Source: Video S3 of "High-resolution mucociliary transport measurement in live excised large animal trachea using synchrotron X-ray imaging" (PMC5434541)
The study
The authors put glass marker beads on the surface of freshly excised airways from normal sheep and pigs, image them with synchrotron X-rays, and use software to track beads moved by mucociliary transport (cilia carrying mucus and particles along the airway).

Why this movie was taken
To try the method in airway from deeper than the trachea. It shows a segment of normal adult pig airway containing the carina, kept at about 37 °C. The beads are 103 µm high refractive index glass and absorb X-rays, so they look dark. Blue dots mark beads tracked by the software; they are its calls, not ground truth. The paper says there are bubbles on the airway surface. X-rays 30 keV, 250 ms exposures, field about 16.6 × 14 mm. Printed clock 0 to 9 min; the paper analysed 15 s blocks spaced 1 min apart, so the movie probably jumps between blocks. Playback is given as 5x normal speed. View direction, and whether any aerosol was given, are not stated for this run.

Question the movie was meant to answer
Can individual beads be detected and tracked at the carina, and how do they behave over the imaging period?

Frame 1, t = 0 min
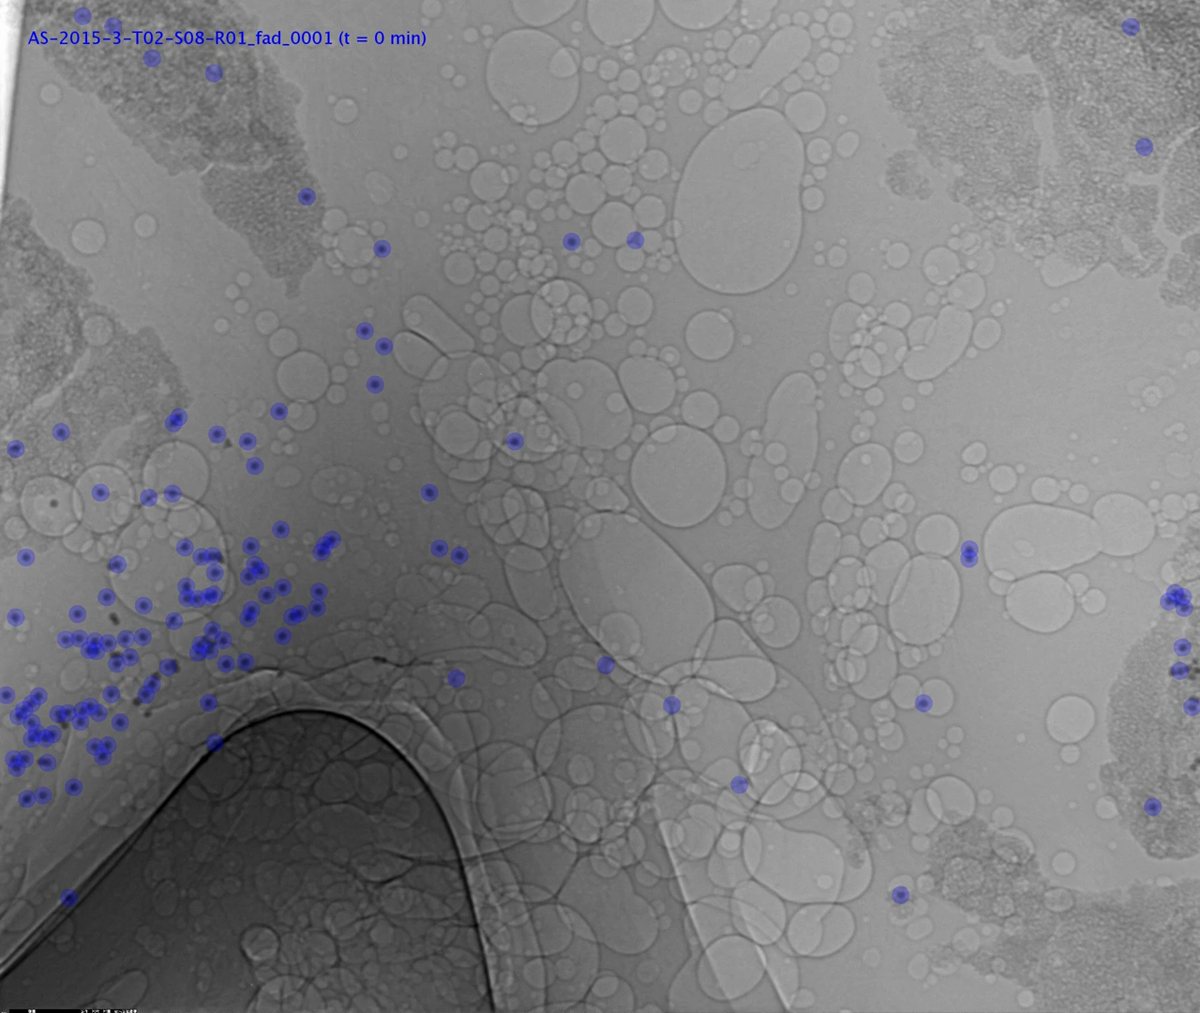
This is the carina of an excised pig airway, the ridge where the airway divides. Large pig airways are normally lined by ciliated and secretory cells, with submucosal glands adding fluid and mucins. Beating cilia in a thin watery layer push the overlying mucus, with trapped particles, past the branch point toward the larynx. Excision removes blood flow and central nerve control, but ciliary beating is generated within the cells, so warm, moist tissue can keep clearing for some time. The glass beads test whether it does so here, where streams from two branches should meet and go around the ridge.

The dense arch is probably the tissue between the diverging branches, which would put the trachea above it, though the view direction is not given. Most beads lie on one flank of the arch, many in clumps. A smaller cluster lies far across on the opposite side, and a few are scattered between. That probably reflects where they landed, since one frame cannot show transport. Rounded gas bubbles, many overlapping because X-rays superimpose the walls, indicate abundant surface liquid that has become frothy; they could block, carry or deflect beads. The granular patches are probably finer foam, since similar ones cover much of the pig trachea in the same study. Most clustered marks sit on dark beads, but some dark particles are unmarked and isolated marks are less certain.

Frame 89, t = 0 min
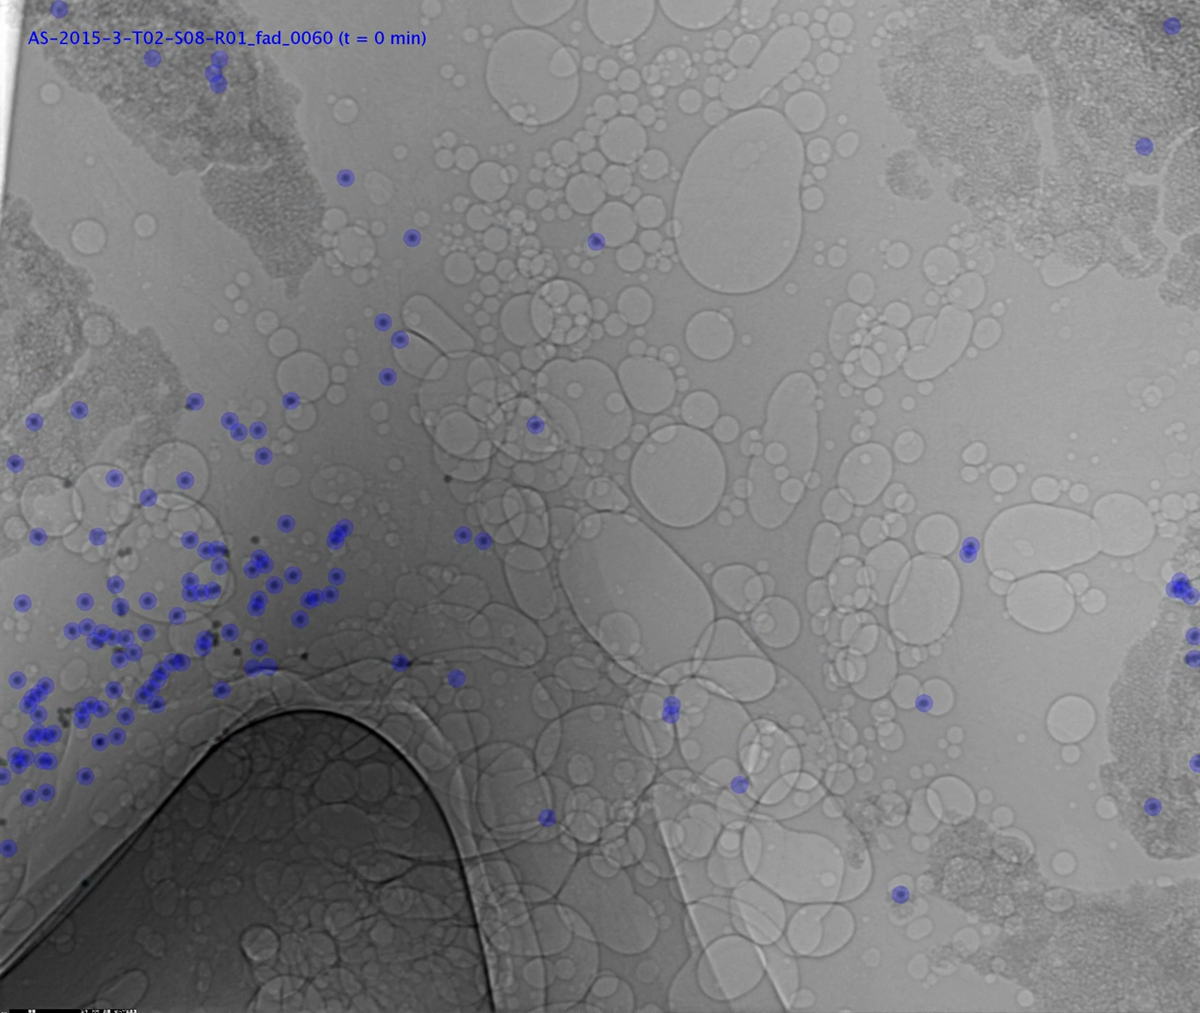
The airway is now visibly clearing particles on both sides of the ridge. Over this first block of about 15 s, beads from the crowded flank creep past the ridge and on toward what is probably the trachea. The smaller cluster on the far opposite side also advances, at about 0.7 to 1.1 mm/min, and some of it leaves the field. The advance is steady, as expected if many ciliated cells together keep pushing the mucus.

Speed varies locally. Beads beyond the ridge move roughly 0.2 to 0.6 mm, about 1 to 2.5 mm/min, while many on the flank make only 0.4 to 0.8. Uneven ciliary beating, mucus thickness or attachment could explain this. Some clumps keep pace with neighbouring single beads, as if carried in the same mucus. Opposite, a touching pair creeps at only 0.2 mm/min and a dark bead beside a granular patch does not move, so some beads are probably held.

The bubbles and ridge stay in place, which argues against the whole specimen drifting. The foam may lie on another surface or be held in place, but gravity-driven liquid flow is not excluded.

Some marks on bubble edges do not move and are probably false calls. Some moving beads lose their marks, so a lost mark does not mean a cleared bead.

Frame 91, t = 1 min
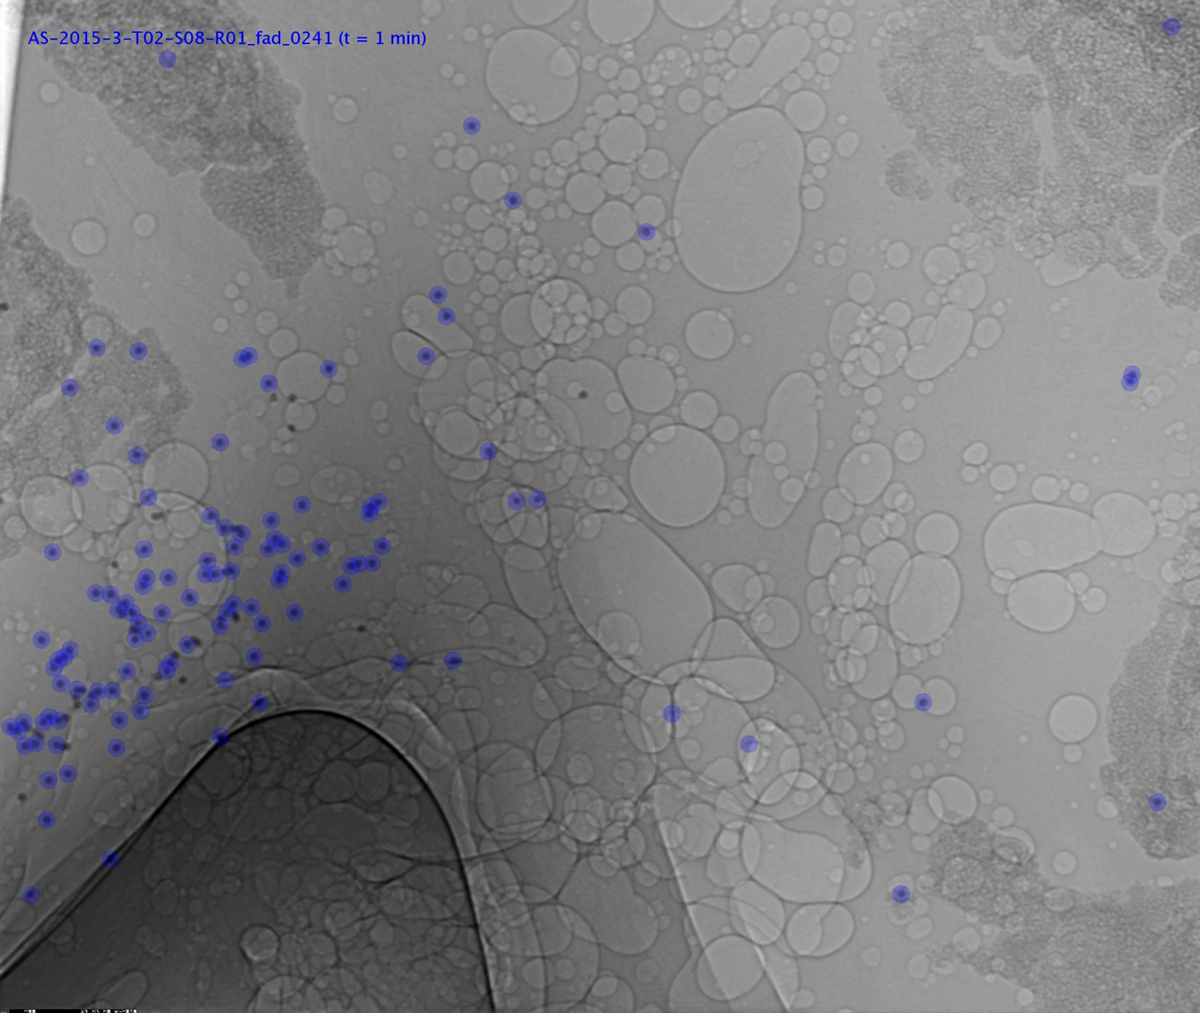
The airway keeps carrying beads past the ridge, so clearance outlasted the first block. No frames cover the 45 s between views, but several clumps keep their shape well enough to match.

Clumps on the flank of the ridge have moved about 0.35 to 0.75 mm (0.5 to 1 mm/min). Matched beads just beyond it cover about 0.6 to 0.9 mm, and the two farthest may have gone 1.5 to 2 mm. The mucus thus seems to move faster away from the crowded flank, perhaps because it is thinner or less anchored there. Intact clumps suggest beads ride in cohesive mucus.

Beyond the ridge, the paths run obliquely across the airway, so the flow does not simply follow the airway axis. Oriented ciliary beating could steer them, though fluid flow could too.

The opposite side has changed most. Its edge cluster has left the field, and the pair that only crept before now lies over 3 mm farther on with the same spacing and tilt. If it is the same pair, it averaged more than 4 mm/min, as if beads held in the mucus had been let go. The dark bead beside the granular patch is still held. Several marks and most bubbles stay fixed, while some moving beads are unmarked.

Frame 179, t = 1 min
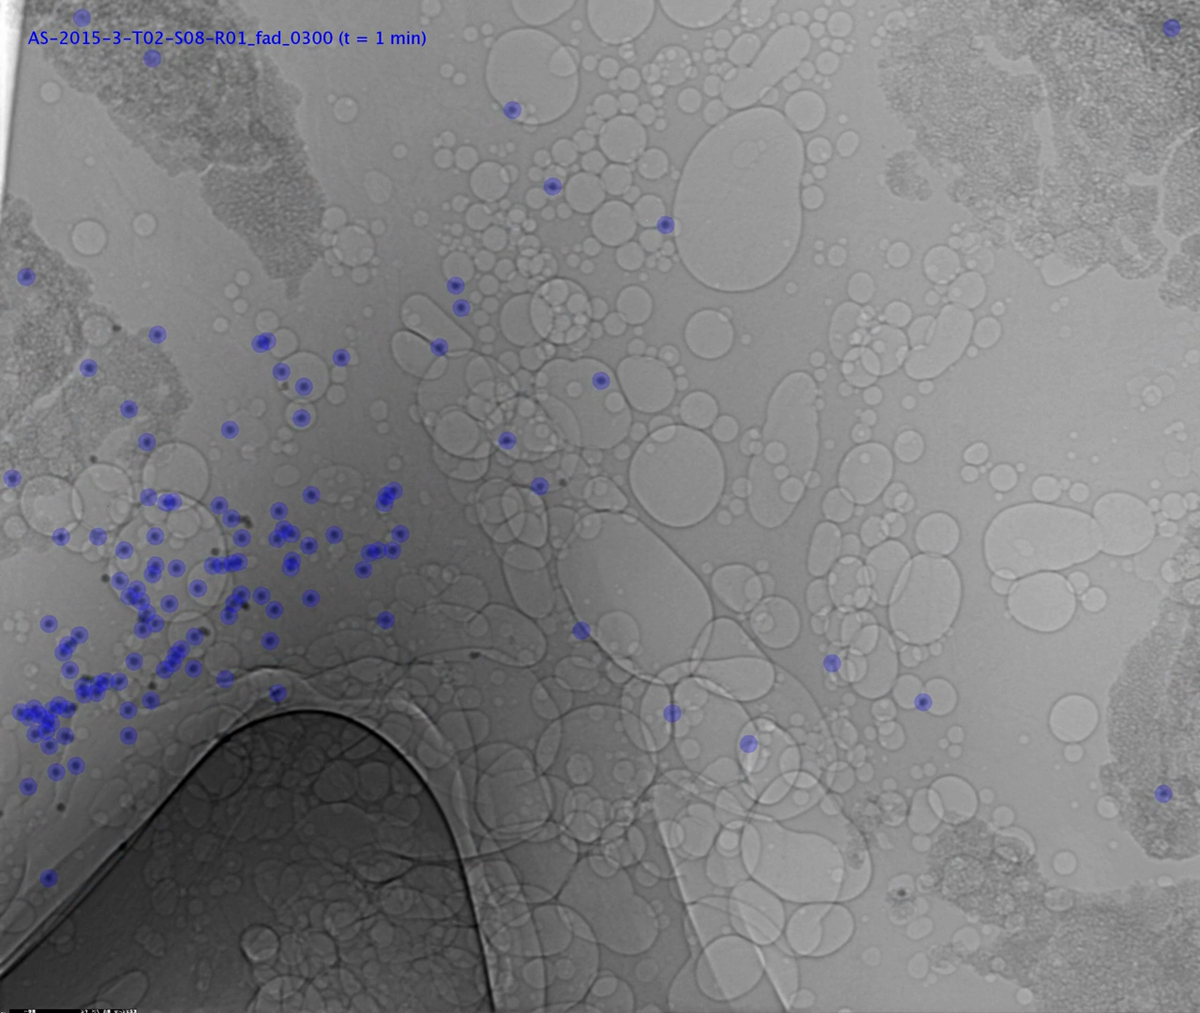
The mucociliary layer keeps the beads moving throughout this roughly 15 s block, in one shared oblique direction but at very different local speeds. Beads in the crowded flank of the ridge advance about 0.15 to 0.35 mm (0.6 to 1.4 mm/min), while the two farthest single beads beyond it cover about 0.6 mm (2.4 mm/min).

The pair on the opposite side moves fastest, travelling steadily about 1.3 mm in 12 s (6 to 7 mm/min) before leaving the field. That makes its suspected earlier 3 mm jump more plausible. Another bead on that side moves only about 0.2 mm, so the difference is local, probably reflecting ciliary drive, mucus thickness or anchoring. Liquid running over the surface could also speed the pair.

New beads enter from the crowded side, so particles are also being carried in from outside the view. The bubbles again stay still, as do marks on their edges. Flickering marks in the granular patches are probably false calls.

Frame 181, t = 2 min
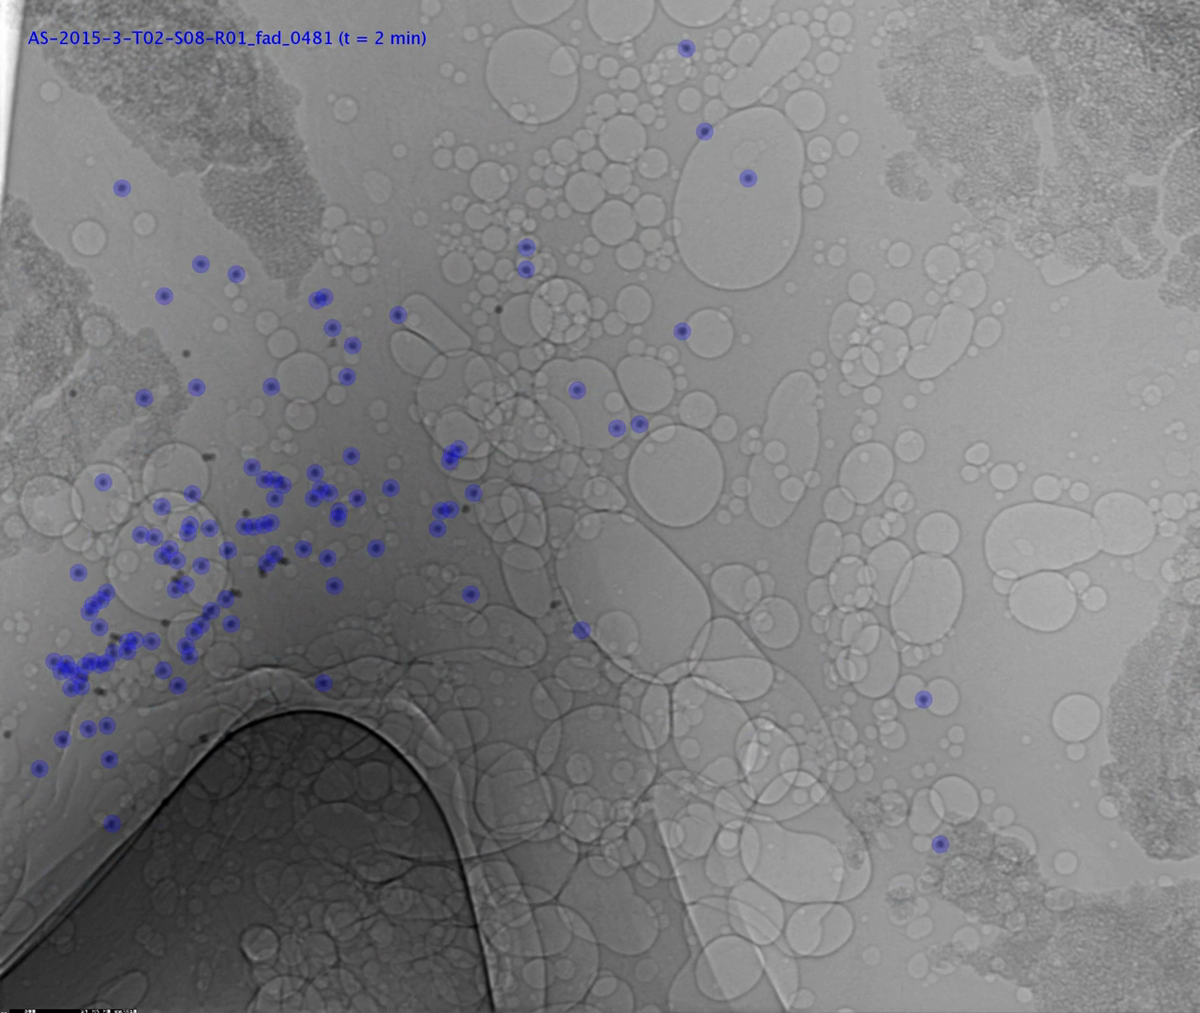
The mucociliary layer has clearly sped up into the third block. Across the unseen 45 s, most clumps and bead pairs keep their arrangement, so beads probably still ride in cohesive mucus.

Crowded-flank beads advance about 0.7 to 0.9 mm (0.9 to 1.2 mm/min), nearly twice as far as over the previous gap. Beyond the ridge, matched beads cover 1 to 1.3 mm (1.3 to 1.8 mm/min). The farthest two may have gone over 2 mm, but that match is uncertain. Stronger ciliary beating or better-hydrated mucus could explain the gain, as could draining liquid.

The paths now appear to bend: beads low on the flank climb steeply alongside the ridge, whereas those near its apex cut more directly across. Locally turned ciliary beating could steer mucus around the carina, as could surface liquid.

On the opposite side, the dark bead that sat beside a granular patch for over a minute has gone from its place, and one now lies about 0.9 mm along. It was probably held and then released. In piglet trachea, goblet-cell mucin is thought to anchor gland mucus briefly to the surface, giving uneven, intermittent transport (PMC5596833); whether that happens here is a guess.

Bubbles stay put. The granular-patch marks that vanished were probably mostly false calls, although some moving beads also lack marks.

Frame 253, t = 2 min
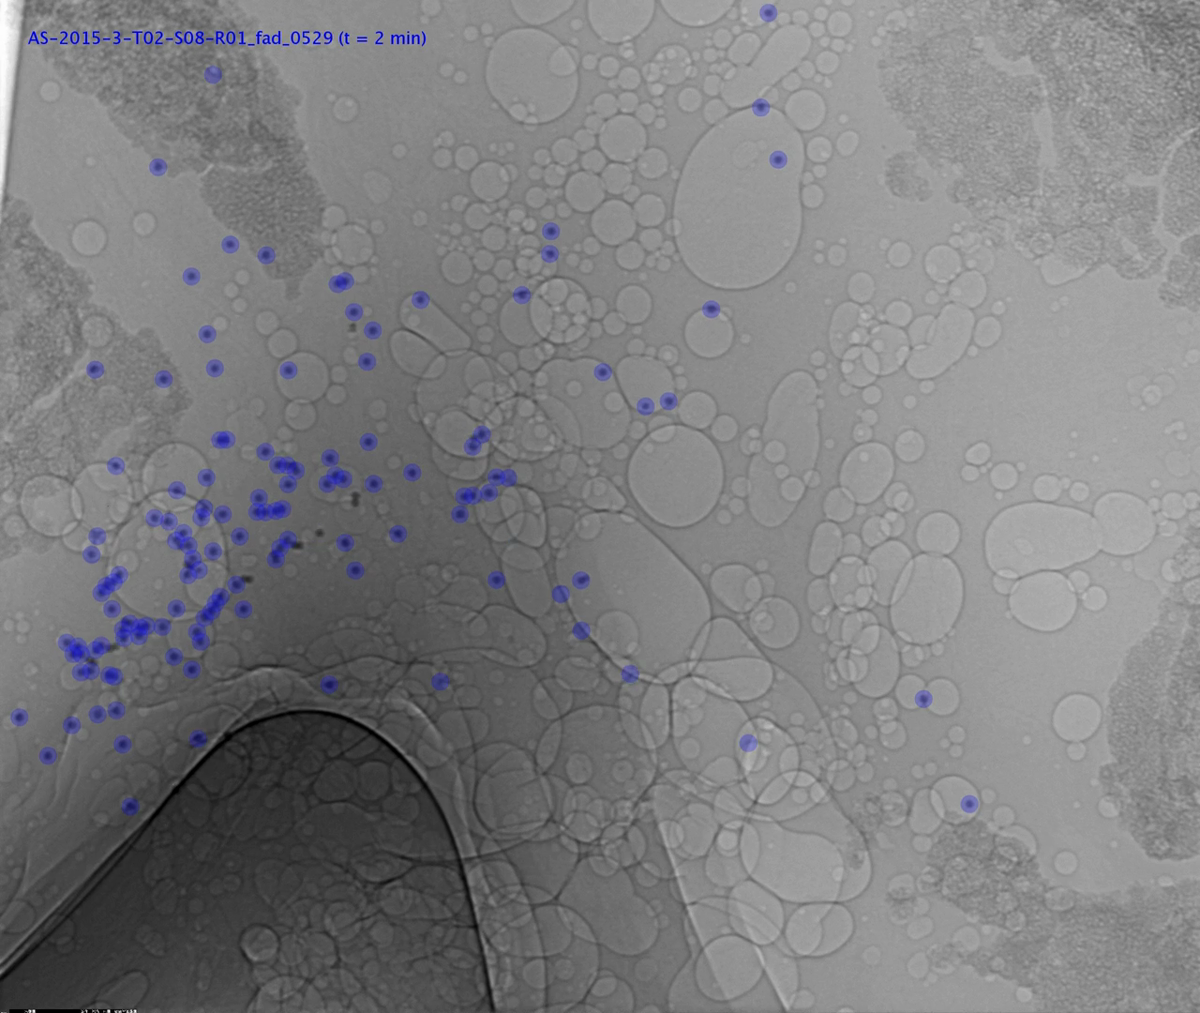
The mucociliary layer keeps moving beads through this roughly 12 s of the third block, clearly faster than in the last one: at the same places on the flank, beads run about 1.4 to 1.9 times as fast. Because the ground is the same, stronger drive or less resistance there is needed, rather than beads merely reaching a faster region. Beads on the crowded flank advance about 0.2 to 0.35 mm (1.1 to 1.8 mm/min), climbing steeply low down and turning across nearer the apex, which supports the bent path.

Transport speeds up farther along. Beads just beyond the ridge cover 0.35 to 0.6 mm, while the farthest moves about 1.2 mm (6 mm/min), quickening as it goes. Its two neighbours move more slowly, so the spacing of the three changes: the mucus shears here, although clumps and a close pair elsewhere stay intact.

On the opposite side one bead, probably the released one, moves 0.7 mm while a nearby mark stays fixed. A dark dot remains when that mark lapses, so it is probably a stuck bead rather than a false call. A bead at the ridge apex creeps at only about 0.4 mm/min, and another low on the ridge margin slips backward at a similar speed, suggesting weak or misdirected drive along the ridge itself.

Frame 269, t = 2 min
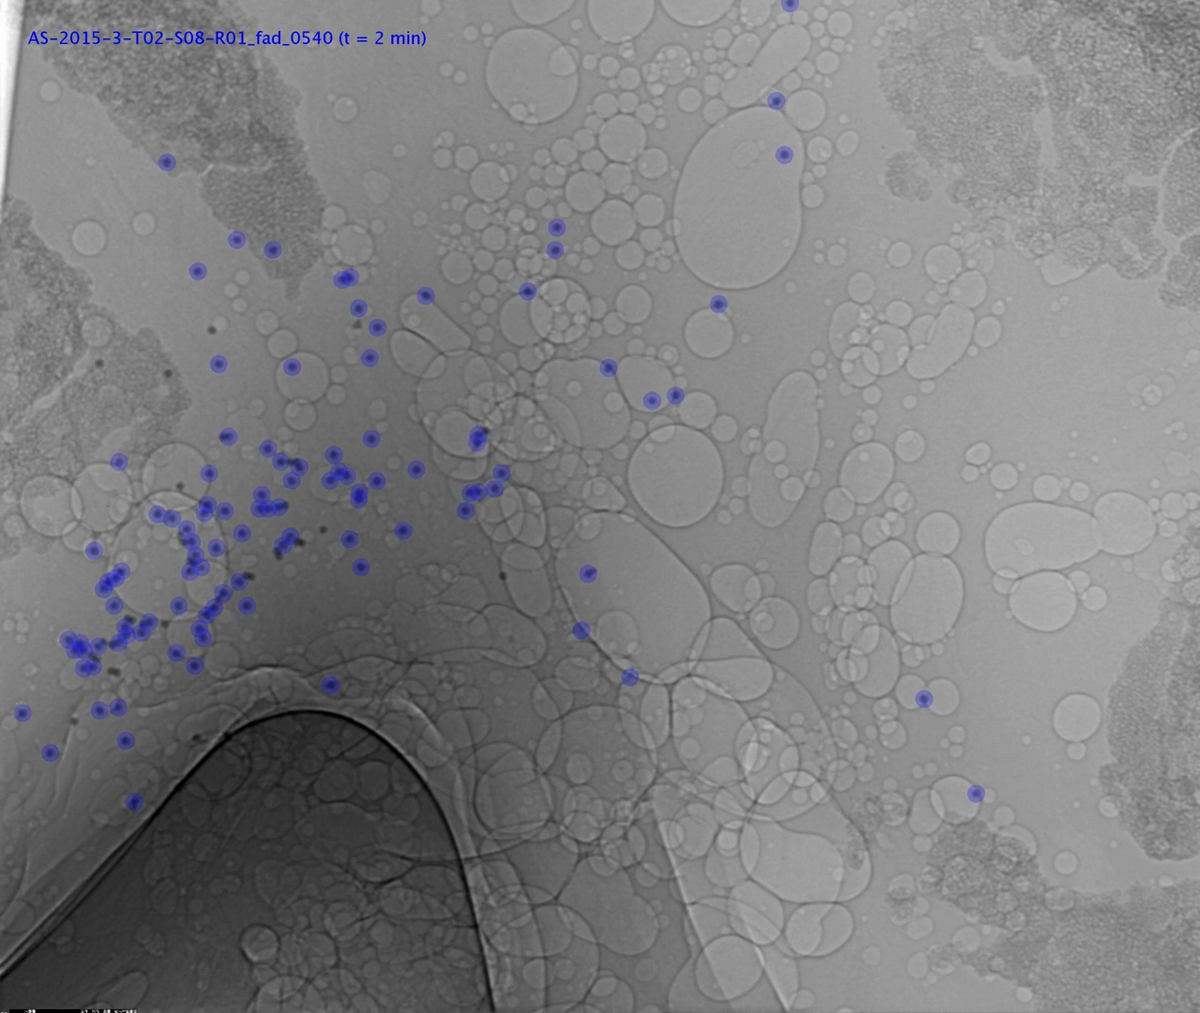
The mucociliary layer keeps up its pace over the last roughly 3 s of this block, so nothing suggests the cilia are tiring. Crowded-flank beads advance about 0.06 to 0.08 mm (1.2 to 1.8 mm/min), and most beyond the ridge about 0.1 to 0.13 mm (2 to 3 mm/min). Clumps move without obvious loosening.

Far beyond the ridge, the leading bead has quickened to about 7 mm/min, from about 5 at the start of the block. The one behind it now moves at about 5 mm/min, up from 4, while the third stays near 2.4. Stronger local drive, thinner mucus or surface liquid could pull the leaders ahead, but it is not yet clear whether the place or the beads' own patch of mucus is fast. On the opposite side, one bead climbs at about 3 to 4 mm/min beside its fixed neighbour; the bead at the apex barely moves.

Several marks drop out on the flank and beyond, but dark beads remain beneath and have moved on, so this is not clearance. A few marks on bubble edges vanish with no clear bead left, so those were probably false calls.

